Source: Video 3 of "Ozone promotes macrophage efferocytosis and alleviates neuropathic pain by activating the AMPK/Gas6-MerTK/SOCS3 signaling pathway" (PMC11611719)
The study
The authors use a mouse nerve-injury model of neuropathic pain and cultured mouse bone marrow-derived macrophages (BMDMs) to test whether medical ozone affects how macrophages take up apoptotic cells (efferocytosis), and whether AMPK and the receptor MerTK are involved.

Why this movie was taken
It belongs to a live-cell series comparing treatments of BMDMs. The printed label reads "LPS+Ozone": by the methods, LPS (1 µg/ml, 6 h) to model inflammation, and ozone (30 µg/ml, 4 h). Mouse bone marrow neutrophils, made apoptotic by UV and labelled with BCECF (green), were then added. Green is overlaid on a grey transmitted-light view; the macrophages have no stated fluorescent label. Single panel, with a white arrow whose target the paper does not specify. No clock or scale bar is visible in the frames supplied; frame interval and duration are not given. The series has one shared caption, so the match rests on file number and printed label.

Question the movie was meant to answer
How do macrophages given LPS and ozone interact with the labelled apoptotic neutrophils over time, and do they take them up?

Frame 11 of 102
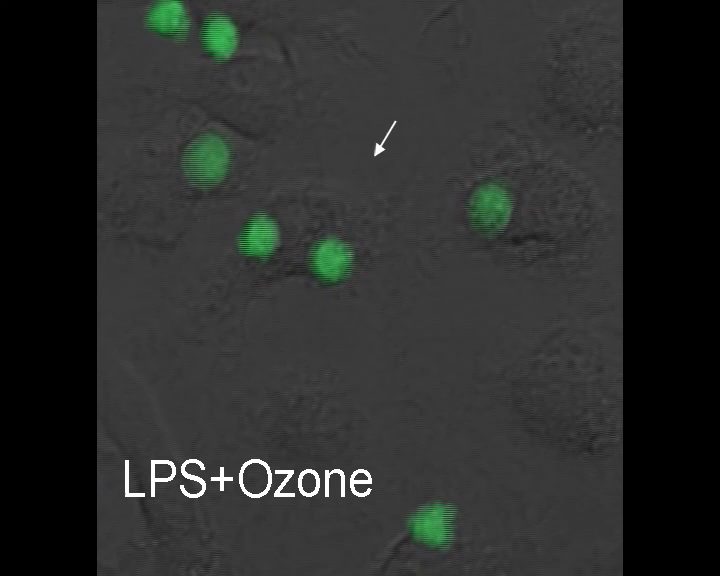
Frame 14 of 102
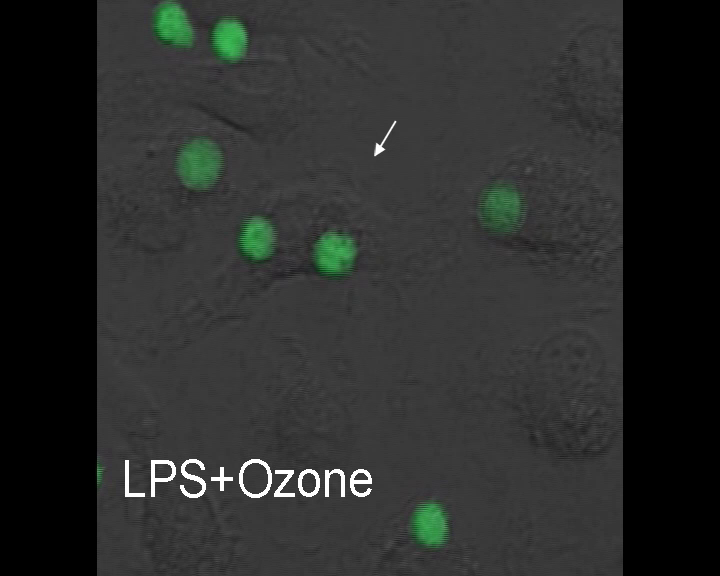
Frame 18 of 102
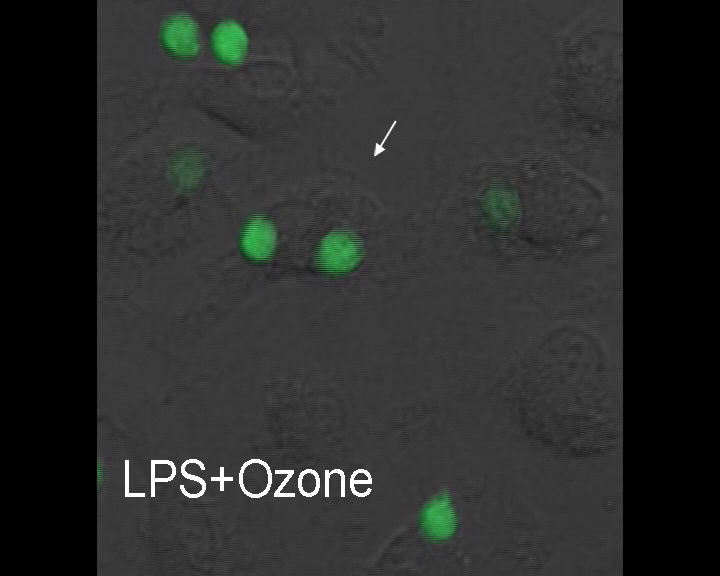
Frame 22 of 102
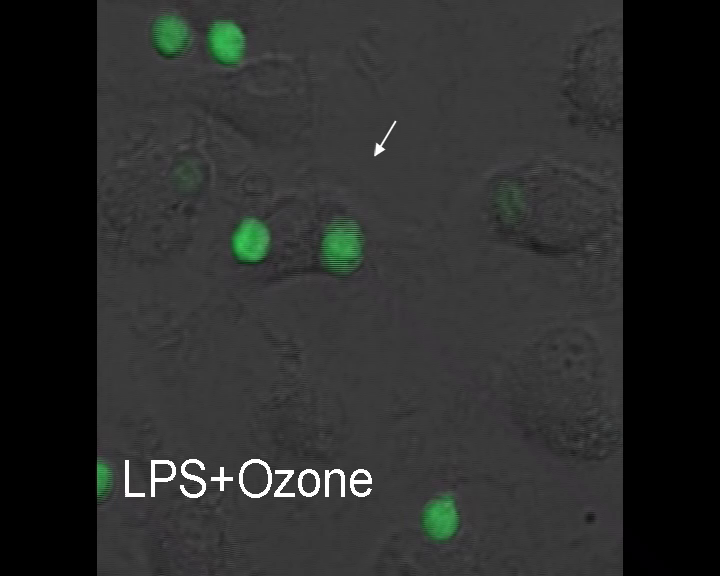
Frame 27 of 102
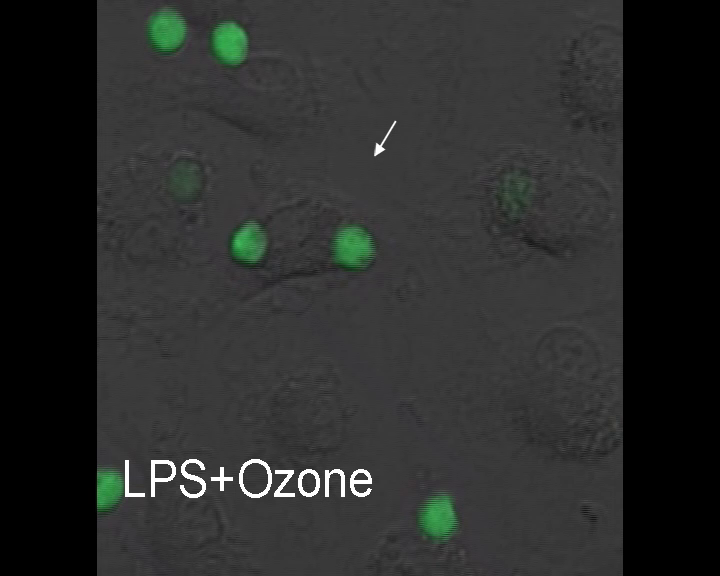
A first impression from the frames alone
Dye loss is staggered and similar for corpses with and without clear macrophage contact. Seen: two corpses fade over about 11-22, then single corpses at about 32-36, 58-62, 68-74 and 92-96, while the far lower neutrophil stays labelled. Events at the arrow macrophage alternate with losses in the distant pair, where no surrounding macrophage is visible. Known: BCECF can fall through acid quenching or through membrane leakage. Inference: a stochastic, corpse-intrinsic rupture clock could produce much of the sequence, with macrophages acting on already failing corpses. This is the null model that any efferocytosis score from BCECF loss must beat.

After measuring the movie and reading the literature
Corpse dye loss staggered; contact comparison lacks control
Dying neutrophils lose their green dye one by one, but the supposedly free ones in this movie sit against a macrophage when they lose it, so the movie cannot test whether they fail on their own clock; in sister movies two corpses do lose dye with no engulfment visible.

The decisive tests are missing: corpses without macrophages, an impermeant dye, a pH reference and blind scoring. None can be run on these files, so whether corpses fail on their own clock is untested here.

The first reader saw labelled apoptotic neutrophils losing green one after another, apparently whether or not a macrophage held them. The staggering is real: 6 of 7 tracked corpses lose essentially all signal, crossing at about frames 18 (two), 34, 59, 70 and 93-96, and one keeps 30%. Neighbours stay bright while each goes dark, so lamp or focus is not the main cause. An eighth corpse leaves the frame.

The comparison 'with and without contact' fails: none of the six is cleanly free. The right member of the distant pair meets a granular macrophage edge as it loses dye; the left one is against the same cell and leaves an unlabelled outlined body. Time courses also differ: one arrow corpse swells first, the other dims inside a cup-like rim, two keep a residue, and one loses half before its step.

Across six movies, 7 of 10 fast falls occur in or entering a macrophage; one more is probable and two show only contact. With ozone alone, a corpse falls to 7% in two frames as macrophage texture replaces it. With AICAR, a corpse is enclosed, shrinks, re-expands and then goes dark. Three attached but un-engulfed corpses (LPS, LPS+ozone+CC, AICAR) never fully lose dye.

Several measurements go the other way. In saline one corpse drops to 0.4 in about five frames while still outside, making the tally 7 of 11, and is taken in later. In ozone one fades without visible contact, though its brightness also jumps threefold. Two corpses in the main movie leave outlined bodies without shown engulfment. Some enclosed corpses keep dye for tens of frames, and the AICAR corpse had dimmed before enclosure.

A mixture is therefore favoured, at only about 50%: fast loss mostly with coverage, plus loss that needs no uptake. Mechanism is inference.

The paper does not plot or discuss dye retention in the passages and figure read; it scores 15-minute stills. Secondary necrosis and the ambiguity of dye-based scores are known (PMC11024195, PMC12401683). What remains is a caution: BCECF disappearance alone is not proof of clearance, and the free-corpse control is absent from the material examined.

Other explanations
(a) Corpse-intrinsic stochastic rupture as main driver (about 20%). For: staggered order; A and C persist as unlabelled bodies; Video 1 lower falls fast outside and Video 4 right falls without uptake. Against: 7 of 10 (or 7 of 11) fast falls are in or entering a macrophage; 3 attached, un-engulfed corpses (Videos 2, 7, 6 right) never lose dye fully in 80-108 tracked frames. Untested: no macrophage-free field.
(b) Acid quenching in sealed phagosomes (about 15%). For: BCECF dims in acid (established knowledge); C and D, and Video 6 low, keep a dim residue. Against: B, F and E reach zero in a few frames; Video 1 lower dims before uptake. Untested: no pH reference.
(c) Focus, exposure or bleaching as main cause (about 15%). For: slow falls of A and G, halo drift, threefold jump in Video 4 right at about 59-64, rise to 2.2x in Video 2. Against: single corpses reach zero while others in the same frames stay bright.

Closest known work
Nearest opened: PMC11024195 (epHero; passages). Same: says uncleared apoptotic cells undergo secondary necrosis and that dye labels confuse uptake, acidification and digestion. Differs: genetic ratiometric probe; no BCECF loss curves of contacted versus free neutrophils in the passages read.
PMC12401683 (NINJ1; passages). Same: apoptotic cells proceed to membrane rupture and content release by themselves. Differs: no phagocyte comparison in the passages read.
Not opened, abstract only: PMC4979515 (secondary necrotic neutrophils release cytosolic proteins); PMC7612538 (live corpse tracking in fly); PMC9184625 (TRPM7 in efferosome acidification).
What is left as new: only single-corpse BCECF traces in these movies, with a by-eye coverage tally. Five searches are not exhaustive.

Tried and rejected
H was dropped (leaves frame). Frames 1-9 were not used as baselines in the main movie because corpses were still settling or out of focus. The automatic largest-step finder placed some steps late (residual tails), so threshold crossings and raw curves were used. Radial red-channel profiles gave a persistent dark rim for C to frame 86 and near zero for A at 86, although a check shows a thin ring (tracking cannot follow an unlabelled body), so they were not relied on. My first version called all loss outside macrophages gradual; Video 1 lower speaks against that and the claim was narrowed. No survival statistics: 7 corpses, no control arm, unknown interval.

